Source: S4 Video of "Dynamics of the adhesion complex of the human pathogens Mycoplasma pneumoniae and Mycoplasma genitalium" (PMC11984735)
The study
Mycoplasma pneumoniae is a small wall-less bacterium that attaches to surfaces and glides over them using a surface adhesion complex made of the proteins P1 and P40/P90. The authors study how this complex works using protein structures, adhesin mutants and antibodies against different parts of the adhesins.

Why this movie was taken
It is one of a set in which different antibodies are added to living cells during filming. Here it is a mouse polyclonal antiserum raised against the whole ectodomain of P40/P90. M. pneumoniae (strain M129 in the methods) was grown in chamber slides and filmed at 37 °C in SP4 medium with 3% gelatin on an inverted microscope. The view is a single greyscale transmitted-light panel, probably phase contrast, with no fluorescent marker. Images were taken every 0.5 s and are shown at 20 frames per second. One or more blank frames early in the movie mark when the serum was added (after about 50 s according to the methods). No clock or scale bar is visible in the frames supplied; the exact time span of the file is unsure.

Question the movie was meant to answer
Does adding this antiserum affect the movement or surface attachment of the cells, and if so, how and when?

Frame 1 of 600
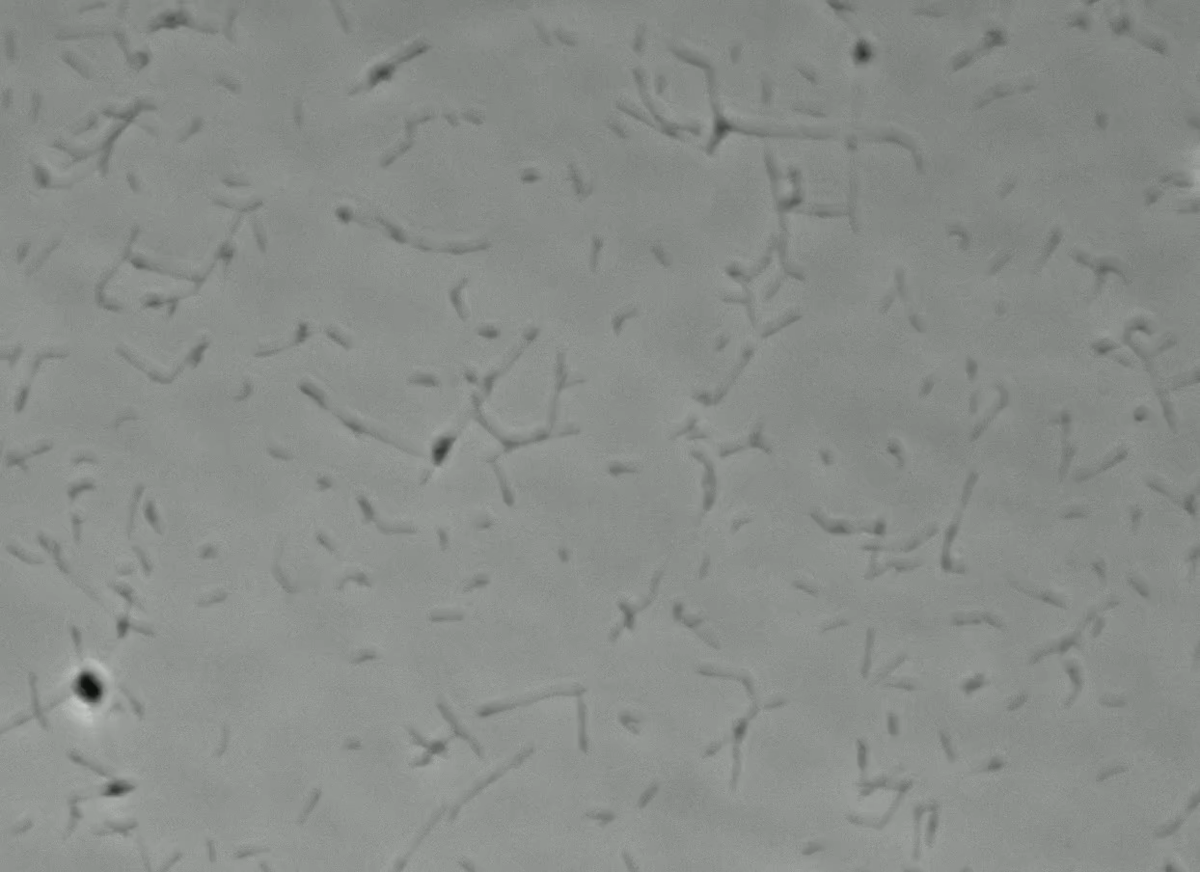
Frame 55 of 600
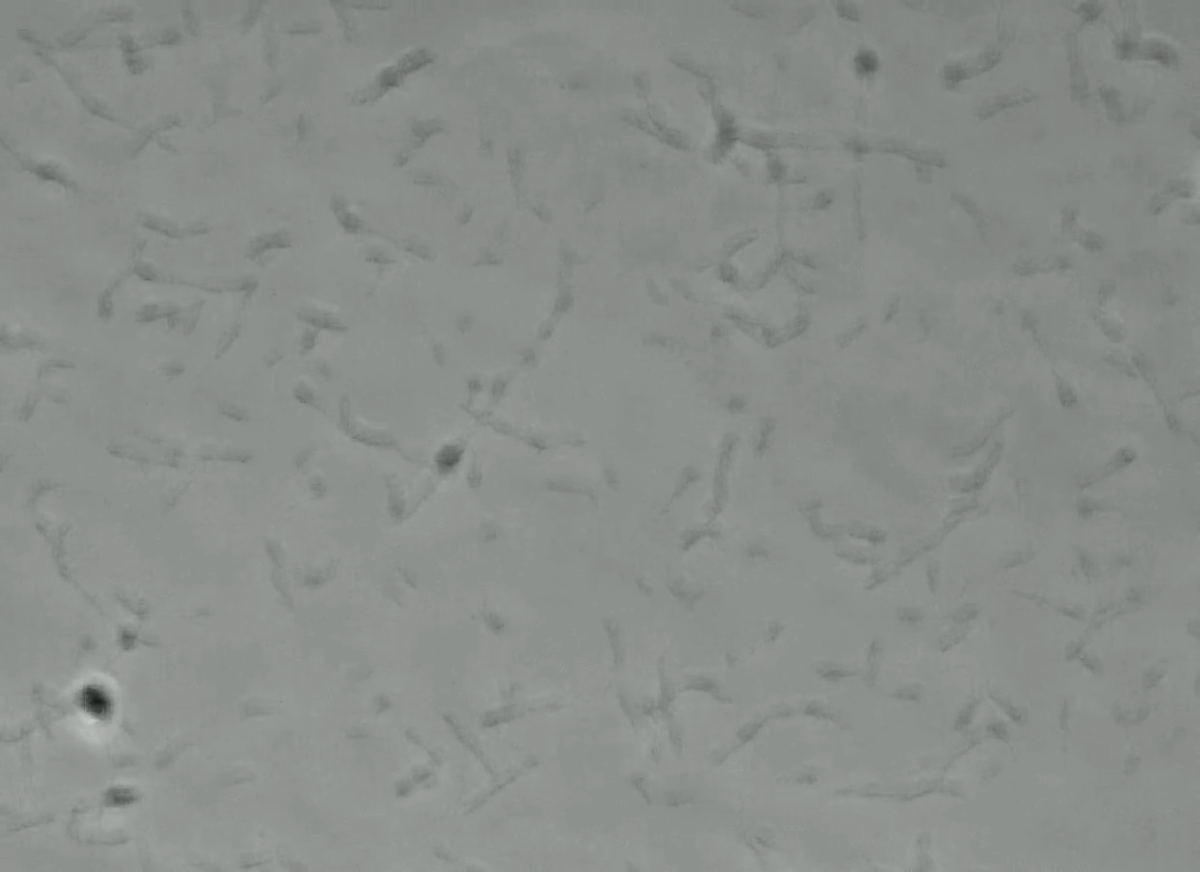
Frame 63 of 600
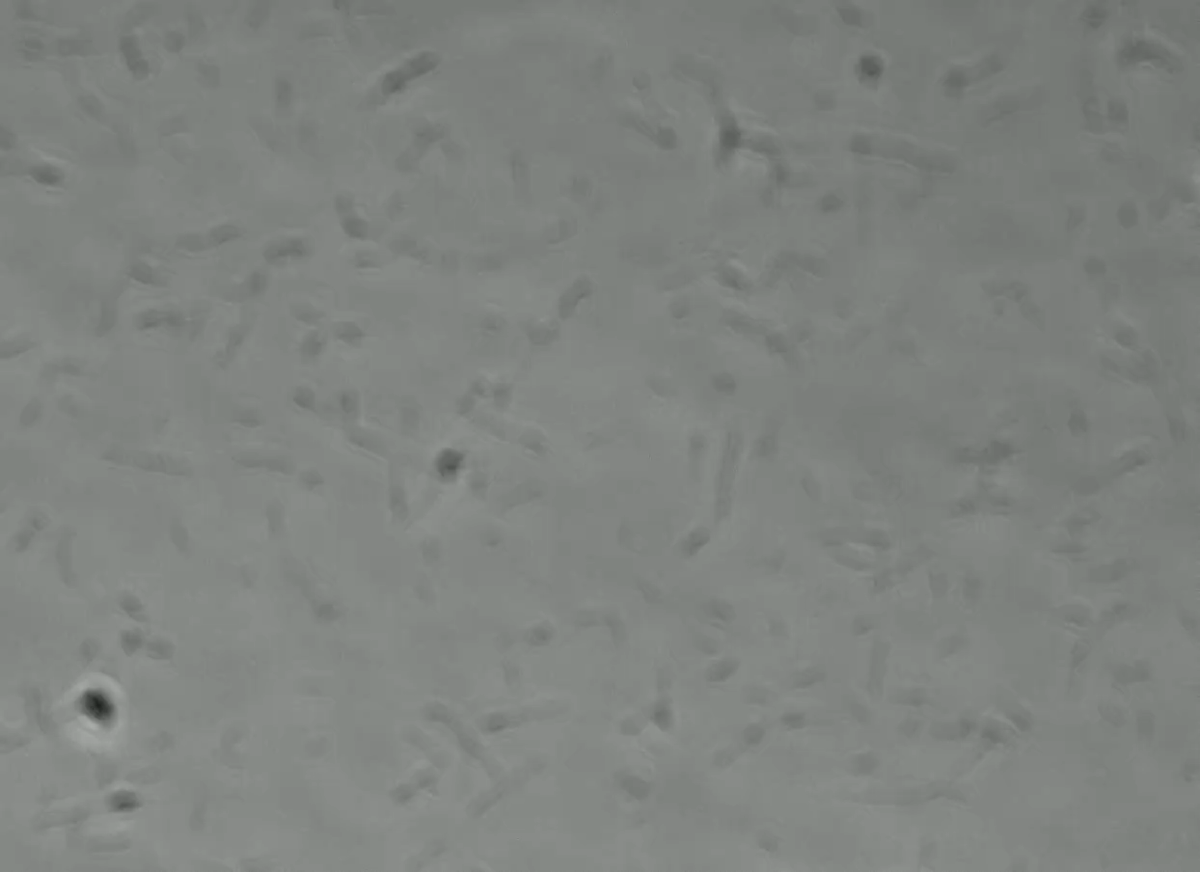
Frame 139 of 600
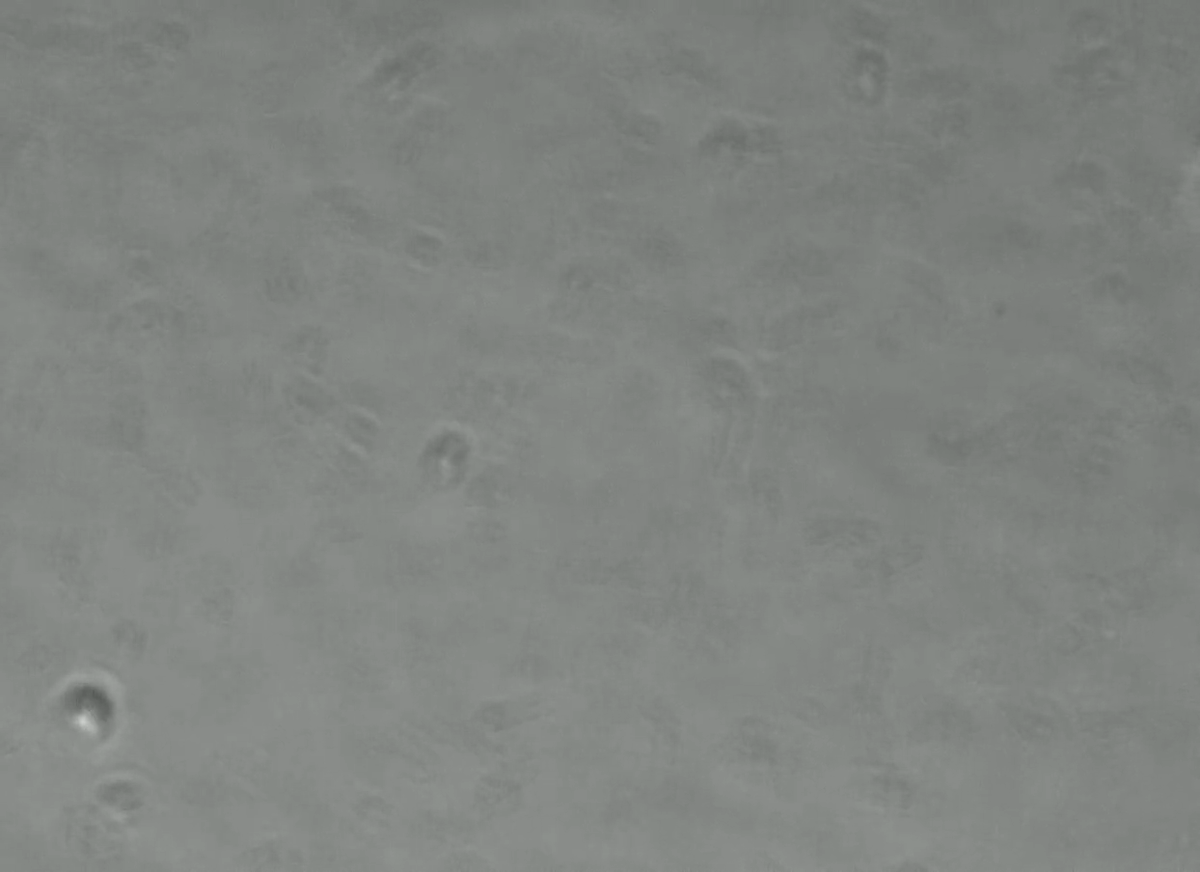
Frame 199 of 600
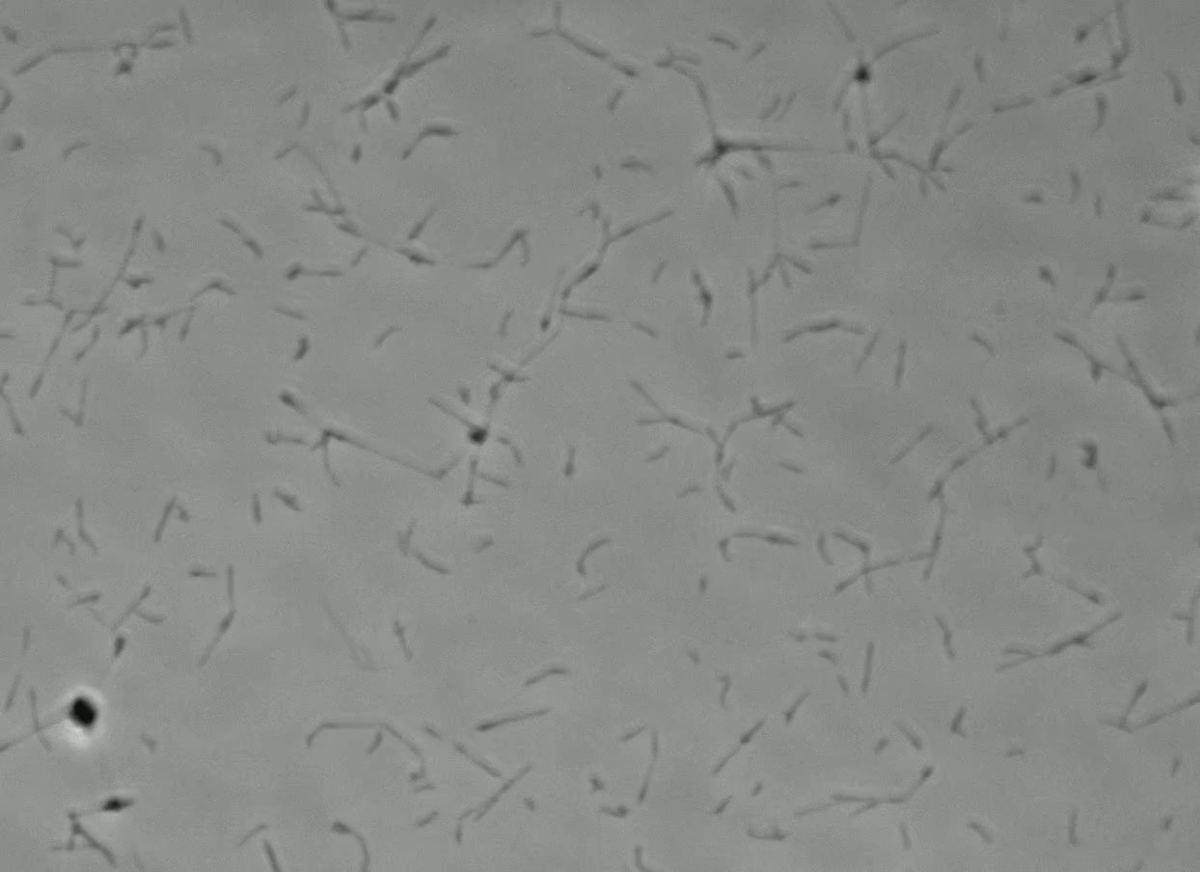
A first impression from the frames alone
The stalled rod's site may already be occupied by a dark compact cell before serum. The notes and summary say this rod came to rest about 7 s after serum, which invites an antibody-locking reading. The close-ups at frames 18 and 35 already show a short dark cell at nearly the same place, and frame 52 shows a small irregular cluster around it. Allowing for the small drift of the haloed body, the position agrees to within a fraction of a rod length. If it is the same cell, its stall predates the antiserum and is not evidence for locking. Neighbours leaving the cluster would then have made it look newly arrived. Another cell stopping at a preferred site is also possible.

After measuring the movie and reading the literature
The stuck bacterium was stuck before the antiserum
One bacterium-sized rod that seemed to freeze just after antiserum was added was already fixed at that spot beforehand, in 38 of 38 sharp frames before and 299 of 299 after, so it is no evidence that the antibody locks cells in place.

Most Mycoplasma pneumoniae cells in this movie glide; a few stay put. In the first reader's notes one dark rod came to rest just after antiserum to P40/P90, as if an antibody had locked it. The finding under test says the rod was already there. For this one object that is right.

What cannot be tested comes first. The serum is added during white frames 58-62, and nothing can be followed through them.

On either side the answer is clear. With the haloed body as landmark, the site is dark in 38 of 38 sharp frames before serum and 299 of 299 after. Only 11 of 165 cell-sized objects in frame 18 keep their place like this; the median object's site is dark in 8% of later frames. The site also stands out in every frame that can be measured from 13 to 90, and position before and after differs by 2-3 px for a rod 19-25 px long.

The frame-52 cluster explains the misreading. Gliders close in at 46-52 and are apart by 57, leaving the rod. Their departure across the blank frames makes it look new.

Some measurements complicate the picture. At frame 66 the rod lies nearly flat, and its outline lengthens, beginning before serum. But the lower end stays within 4 px in 270 of 272 frames while the upper end swings, clearly at 66 and 250-253. At 473-482 another cell overlaps. I infer that it is held near one end; what holds it, whether it is alive, and whether neighbours pull it are untested.

The field as a whole does not arrest. The stationary share of dark area is 0.42 and 0.40 before serum and 0.36-0.41 after, while the same measure rises from about 0.46 to 0.76 in S1 and about 0.5 to 0.81 in S2. It is a coarse measure: S3 is noisy and high throughout. Fixed objects persist across antibody addition in both movies where this can be tested: 32 spots in S3, and 99 of 107 in S1. S2 changes field.

The source paper already has the population result: no significant effect of this serum, 96.4% motile before and 95.7% after, and non-motile cells counted in both periods. Fig 4 and S9 Table add nothing on this. My fixed share of 6.7% exceeds its 3-4% because my objects include debris and clump parts.

This is a sound correction of one rod's history, not new biology.

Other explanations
1. A different rod stopped at the same preferred site after serum. FOR: blank frames and the angle at 66. AGAINST: site dark on both sides of the gap (57 and 63 onward), lower end within 2 px of its usual place at 66, random coincidence within 3 px about 0.3% (this assumes random sites, so it does not by itself exclude a preferred site). No track of the early cell leaving was seen. About 4%.
2. Antibody locked a gliding cell here. FOR: the timing impression only. AGAINST: fixed in 38 of 38 sharp frames before serum; no field-wide rise. About 1%.
3. Inert debris rather than a cell. FOR: never glides, dark, compact, in a set that may contain debris. AGAINST: rod outline, bends and recovers. Not excluded, about 20%; the conclusion about locking is the same.
4. The first reader meant another rod. The main alternative is the tip at (292,389), also present from frame 13 and creeping slowly. No other rod left of the clump first became stationary at 75 and stayed. About 5%.

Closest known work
PMC11984735 (source, opened): the nearest. Same: a small non-motile fraction before and after P40/P90 serum, no effect of the serum on gliding. Different: no single-cell track. What is left as new is only the correction for this one rod.
PMC4923136 (opened, passages): review stating that P1 monoclonals slow gliding cells and remove them from glass (citing Seto 2005, which I did not open).
PMC7280502 (opened, passages): M. genitalium motile frequency scored per strain.
PMC7560827 (opened, passages): P1 and P40/P90 structures and polyclonals; nothing on stalled cells in the passages returned.

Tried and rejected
- Landmark tracking of the top-right dot failed; only the haloed body was used.
- First end-point script returned nothing; rerun as a check.
- Field-wide antibody arrest: not supported.
- A rod newly stalled at 75 left of the clump: only the creeping tip was found.
- Position agreement from the 20 px search was partly circular; replaced by the unrestricted site-occupancy test against 164 other objects.
- Swings at 473-482 as evidence of bending: withdrawn, overlapping cell.
- My fixed share (11 of 165, 6.7%) is above the paper's 3-4%; my objects include debris, junctions and clump parts, so it is not a motile-cell percentage.
- Time: 600 frames for a 10 min run with serum at 50 s suggests about 1 s per file frame (inference), so the 7 s in the notes may be nearer 14 s.

